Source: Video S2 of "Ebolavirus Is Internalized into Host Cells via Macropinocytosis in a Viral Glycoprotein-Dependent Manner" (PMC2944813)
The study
The authors label Ebola virus particles and Ebola virus-like particles (VLPs) with a fluorescent dye, put them on cultured Vero cells (African green monkey kidney epithelial cells), and follow them by live confocal microscopy to study how the virus enters cells.

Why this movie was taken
It is the control for a companion movie of VLPs carrying the viral surface glycoprotein GP. Here the VLPs lack GP. Particles are labelled with DiI (red), a lipophilic dye that goes into the viral envelope. They were adsorbed to Vero cells for 30 min on ice, then the cells were moved to 37°C and imaged. Single panel, red channel only; the cells are not labelled and no cell outlines are visible in the two frames checked. The caption gives one image every 20 s during 15 min at 37°C; the file has 42 frames, about 35 distinct, so the exact time of each frame is unsure. No clock or scale bar is visible in those frames.

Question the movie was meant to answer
How do DiI-labelled VLPs without GP behave on cells over time after the shift to 37°C?

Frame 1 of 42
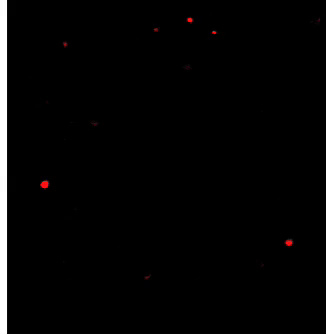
Ebola VLPs lacking GP are sparsely scattered over a Vero cell culture at the start of the 37°C recording: four bright DiI-labelled spots, three dimmer ones and a few very faint ones. In filoviruses generally, the matrix protein VP40 drives budding of enveloped, often filamentous particles, with or without GP. GP normally does two jobs: GP1 engages attachment factors on the cell surface, and after uptake and cleavage in endosomes it binds NPC1, while GP2 drives membrane fusion. A particle without GP keeps its lipid envelope but loses both functions, so any attachment here would have to be nonspecific or through host proteins or lipids in the envelope, such as phosphatidylserine.

Cold allows binding while largely blocking endocytosis; warming restores membrane traffic and actin-driven uptake. The experiment therefore asks whether these particles move along the surface, enter or stay put once the cell is active, and so which behaviours need GP.

DiI reports envelope lipid, so the brightest, broadest spots are probably clumps of VLPs, and the faint ones smaller particles or ones out of focus. With the cells unlabelled, this single frame cannot separate particles on a cell from those on the glass, nor show movement or uptake.

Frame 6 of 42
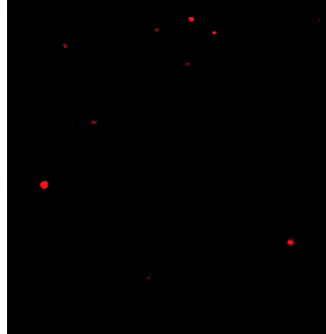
The VLPs without GP stay almost where they were through roughly the first 100 s. Every clear spot can be followed, and most move less than their own width. Particles this small, floating free in medium, would drift widely between images 20 s apart, so these are held by something, either a cell or the glass. Holding without GP fits the nonspecific or host-lipid attachment raised earlier but doesn't prove it.

The small shifts differ in size and direction from particle to particle, so stage drift alone does not explain them. Gentle movement of the underlying membrane or loose tethering could. None of the particles makes the sustained, directed run expected of transport along actin or microtubules.

Two dim particles brighten gradually while one very faint one fades nearly to background. A change in depth relative to the focal plane is the simplest explanation. DiI does not visibly spread into a surrounding membrane, so there is no sign of fusion, and uptake cannot be judged without a cell marker.

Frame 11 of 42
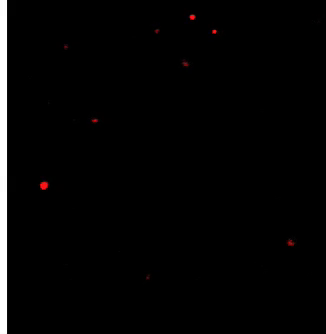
The GP-less VLPs remain held in place to roughly 200 s at 37°C: all nine clear particles persist, and none makes a directed run. Even neighbouring particles shift in different directions, and the elongated mid-field one moves somewhat more than half its length over two images, then partly returns. Such short, reversing motion suggests a particle confined on a tether or riding a moving membrane patch, rather than one carried by a motor. The few wobbling particles might therefore be on cells, though loose attachment to glass could look similar.

The clump far from the others dims, most sharply in the last image, without changing place, and the particle at the upper edge of the field loses nearly half its DiI signal. Meanwhile the mid-field particle and the lowest of the cluster brighten. Uniform bleaching cannot explain opposite changes, so a shift in depth or tilt is more likely. Inward movement by uptake is possible but unproven. Fusion has no support, since no DiI halo spreads around the dimming clump, although dye diluted into a large membrane could become too faint to see.

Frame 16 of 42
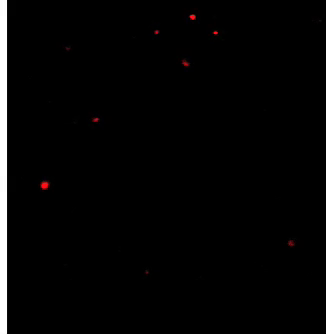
Two dim GP-less VLPs now creep persistently, in different directions. The one low in the field, well away from its nearest neighbour, covers slightly more than its own width in roughly 100 s, and the one at the upper edge moves nearly a width the opposite way, down and toward mid-field, while continuing to dim. The other seven stay well within a width of their places. Both advances are gradual, without the large reversals of the earlier wobble, and the stationary neighbours rule out stage drift. They are probably far slower than motor runs on microtubules, which carry adenovirus at 0.2–2 µm per second in other cells (PMC3185697). A particle riding on cell membrane, pulled by cortical actin flow or by a shifting cell edge, is the more likely explanation, which would place these two on cells. Slow slipping across the glass remains possible, and so does slow drift of a particle already inside.

The distant clump brightens briefly and then dims again in place. That reversal weakens the earlier suggestion of dye dilution or inward movement and favours focal or tilt changes. All nine particles persist without a DiI halo, so fusion remains unsupported and uptake cannot be judged.

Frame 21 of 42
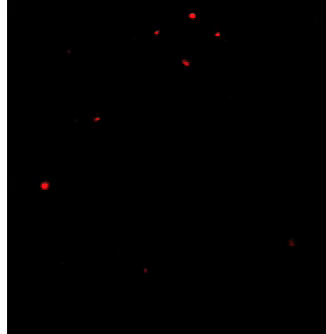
Slow creep now involves several of the GP-less VLPs, while the culture as a whole still holds them. The dim low particle keeps moving gradually. The faint one at the upper edge of the group moves most of its own width in the opposite sense, still dimming, and one of the clustered bright particles shifts steadily away from its neighbours. The brightest clump stays fixed, so neither stage drift nor one flow across the field explains this.

Local, independent movement fits particles attached to different patches of cell membrane, probably carried by cortical actin flow or slow changes in cell shape. It makes attachment to cells more likely for the creeping ones, though slipping on glass is not excluded. The fixed clump could be on glass or on a quiet part of a cell.

The lowest particle of the cluster, now elongated, brightens in place, while the distant clump dims again. Focal or tilt changes would fit both. All nine clear particles persist, with no fast directed run and no spread of DiI, so fusion is still unsupported.

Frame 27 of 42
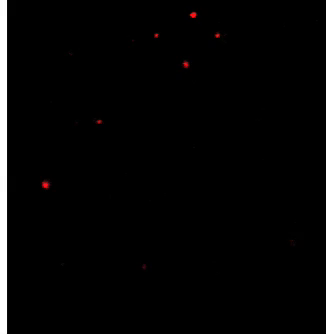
The GP-less VLPs are still held and keep creeping, but over these roughly two minutes neighbours begin to move together. The solitary mid-field particle and the faint one above it shift by similar amounts in the same direction, and a very faint spot beside the mid-field one appears to follow. Part of the cluster shares the downward motion: one dim-to-bright member drops by about its own width, and two others move less. The low particle advances the opposite way, towards them. This amends the earlier emphasis on independent movement: these particles probably share a moving surface, such as a cell pulling in its edge or carrying its membrane on cortical actin flow. The topmost clustered particle and the brightest clump shift little, and a very faint spot near the low particle stays put, so stage drift is not the cause.

The elongated clustered particle now looks compact, as if tilted end-on or folded. The distant clump dims almost to background without moving, and the upper-edge particle loses more than half its remaining signal as it travels. Depth change still fits both, though dye loss or uptake cannot be excluded. No directed run or spreading DiI is visible.

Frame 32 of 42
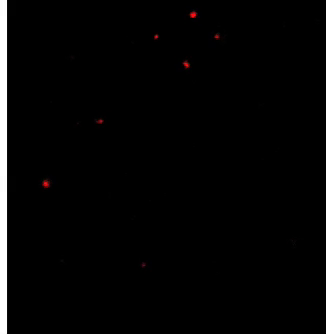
The GP-less VLPs stay bound, and the surface carrying several of them now seems to be drawing inward. The faint particle at the upper edge and two of the clustered ones creep down toward mid-field, while the low particle and its very faint neighbour creep up toward it. The mid-field particle shifts only slightly. That neighbour stayed put earlier but now moves about its own width.

Opposed, converging movement rules out simple stage drift. It fits slow retraction or contraction of an underlying cell, probably through cortical actomyosin, with particles carried as passengers. One cell or several could be involved, since no outlines are visible.

The compact clustered particle looks elongated again, supporting a reversible tilt. The distant clump fades almost to background, one clustered particle loses about a quarter of its signal and the brightest clump about a fifth, while the mid-field and elongated particles hold theirs. Such uneven loss points to focus or depth as well as any bleaching. No particle makes a fast run or spreads DiI around itself; uptake remains undetermined.

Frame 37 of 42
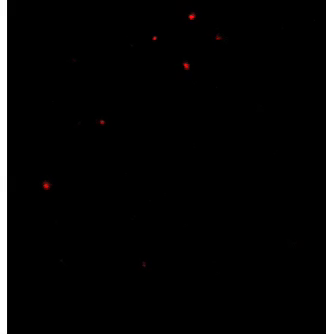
The GP-less VLPs remain bound and slow down rather than starting uptake-like runs, and their movement fits a single contracting cell less well than before. Only the faint particle at the upper edge of the group creeps close to its own width, still toward mid-field, and it regains a little DiI signal, which favours a change of depth over lasting dye loss. The mid-field particle moves sideways by about half its width. The low particle and its faint neighbour have nearly stopped, so the convergence is now one-sided. Among the clustered particles, two shift slightly apart sideways while all four edge downward, and the brightest clump edges downward too. Part of this may be slight stage drift, with the rest from local membrane movement. This weakens my earlier picture of a surface drawing inward; separate patches or cells moving differently are at least as likely.

The mid-field particle keeps a faint tail on its trailing side, perhaps a bent filament or a second small VLP. One clustered particle dims and becomes ragged, probably through tilt or focus. The distant clump is barely detectable. Nothing shows spreading DiI, so fusion is still unsupported, and uptake cannot be judged.

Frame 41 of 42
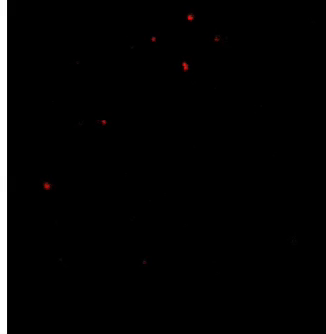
Most GP-less VLPs end the recording as they began, bound and creeping slowly, with none making a fast directed run. The exceptions are in signal: the distant clump has lost nearly all its DiI signal, the upper-edge particle is close to background, and the brightest clump has dimmed to about half or less. The inward pattern returns: the four clustered particles shift together by a fraction of their width, the mid-field particle and its very faint neighbour move sideways toward them, the faint upper-edge particle comes down and across the most, and the low one creeps up. This restores some weight to a contracting cell or sheet, which I downgraded last time. The brightest clump barely moves, so neither stage drift nor uniform rescaling explains it, but without outlines one cell cannot be told from several.

One clustered particle resolves into two touching lobes, probably two VLPs in a clump or a bent filament turning. The mid-field particle's faint tail persists on its trailing side.

So without GP, VLPs can still stay attached, and passive carriage is enough to explain how they move. No DiI spread suggests fusion, and uptake remains untested.

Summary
Ebola VLPs lacking GP keep a lipid envelope, which DiI marks, but lack the viral protein needed for fusion and for GP-dependent attachment. Any binding to Vero cells must rely on envelope lipids or host proteins, or be nonspecific. Few particles are present after the cold step (frame 1). Over about 3 min the nine clear ones mostly wobble in place (frame 11). By about 6–7 min several creep slowly (frame 21), and this continues to about 10 min (frame 32) and 13 min (frame 41); times are approximate.

Over the whole recording the upper-edge particle covers about seven of its own widths, the low one about four, the mid-field one and two of the clustered ones about two to three, and the brightest clump less than half. No tracked particle moves more than about two thirds of its width between consecutive images. Slow carriage on moving cell surfaces, probably driven by cortical actomyosin, explains this best: in the study's virus-free Vero cells (Video S8), edges and internal landmarks also shift within 10 min. The distant clump nearly vanishes, the upper-edge particle fades close to background, and the brightest clump dims to about half or less. No fast directed run or spreading DiI appears.

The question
The movie answers partly. GP-less VLPs stay sparse and bound after warming; most remain traceable, and their movement is slow and local (frames 1, 11, 21, 32 and 41). They show no rapid transport, progressive gathering into clumps or DiI halo, so nothing visible indicates fusion. Several creep persistently, so lack of GP does not mean immobility.

The companion movie of GP-bearing VLPs (Video S1) shows about three times as many detectable particles at the start. Many of those also stay put, but several jump two or more widths between images, one of the brightest back and forth. Nothing here moves like that, which suggests that GP promotes the larger movements. It is one field each, with only 17 images in the companion, so image spacing, particle dose and magnification may differ.

Uptake is not answered: without a cell marker, a surface particle, an internalised one and one on glass look alike, and dimming could be focus, bleaching, dye loss or inward movement. Lack of GP does not exclude uptake either: in other work VLPs without any viral entry protein were internalised by cells made to express TIM-1, which binds phosphatidylserine (PMC3610696), and Vero cells carry TIM-1 (PMC6949903). Images 20 s apart could miss brief runs.

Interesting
1. The upper-edge particle moves persistently and speeds up roughly two- to threefold between the first minutes and the last while dimming nearly to background, with a slight recovery near the end. It may be riding a retracting cell edge out of focus, or entering the cell. The movement is clear; its cause is uncertain. Tests: z-stacks with a membrane label, actin or myosin inhibitors, and an external dye quencher.

2. The mid-field particle and its very faint neighbour travel in the same direction and keep nearly constant spacing, while the low particle moves up toward them and part of the cluster moves down. They probably share one moving surface (moderate confidence), though the distant clump drifts slightly away from the group, so another cell may be involved. Tests: cell outlines and inert surface beads tracked alongside VLPs.

3. The distant clump fades far more than the brightest clump, and some clustered particles brighten, so uniform bleaching is insufficient. It fades with little broadening until it is very faint, and its brief recovery favours focus or tilt, but endocytosis or dye loss remains possible (low confidence). Tests: volumetric imaging, a VP40 core label with DiI, and endocytosis inhibitors.

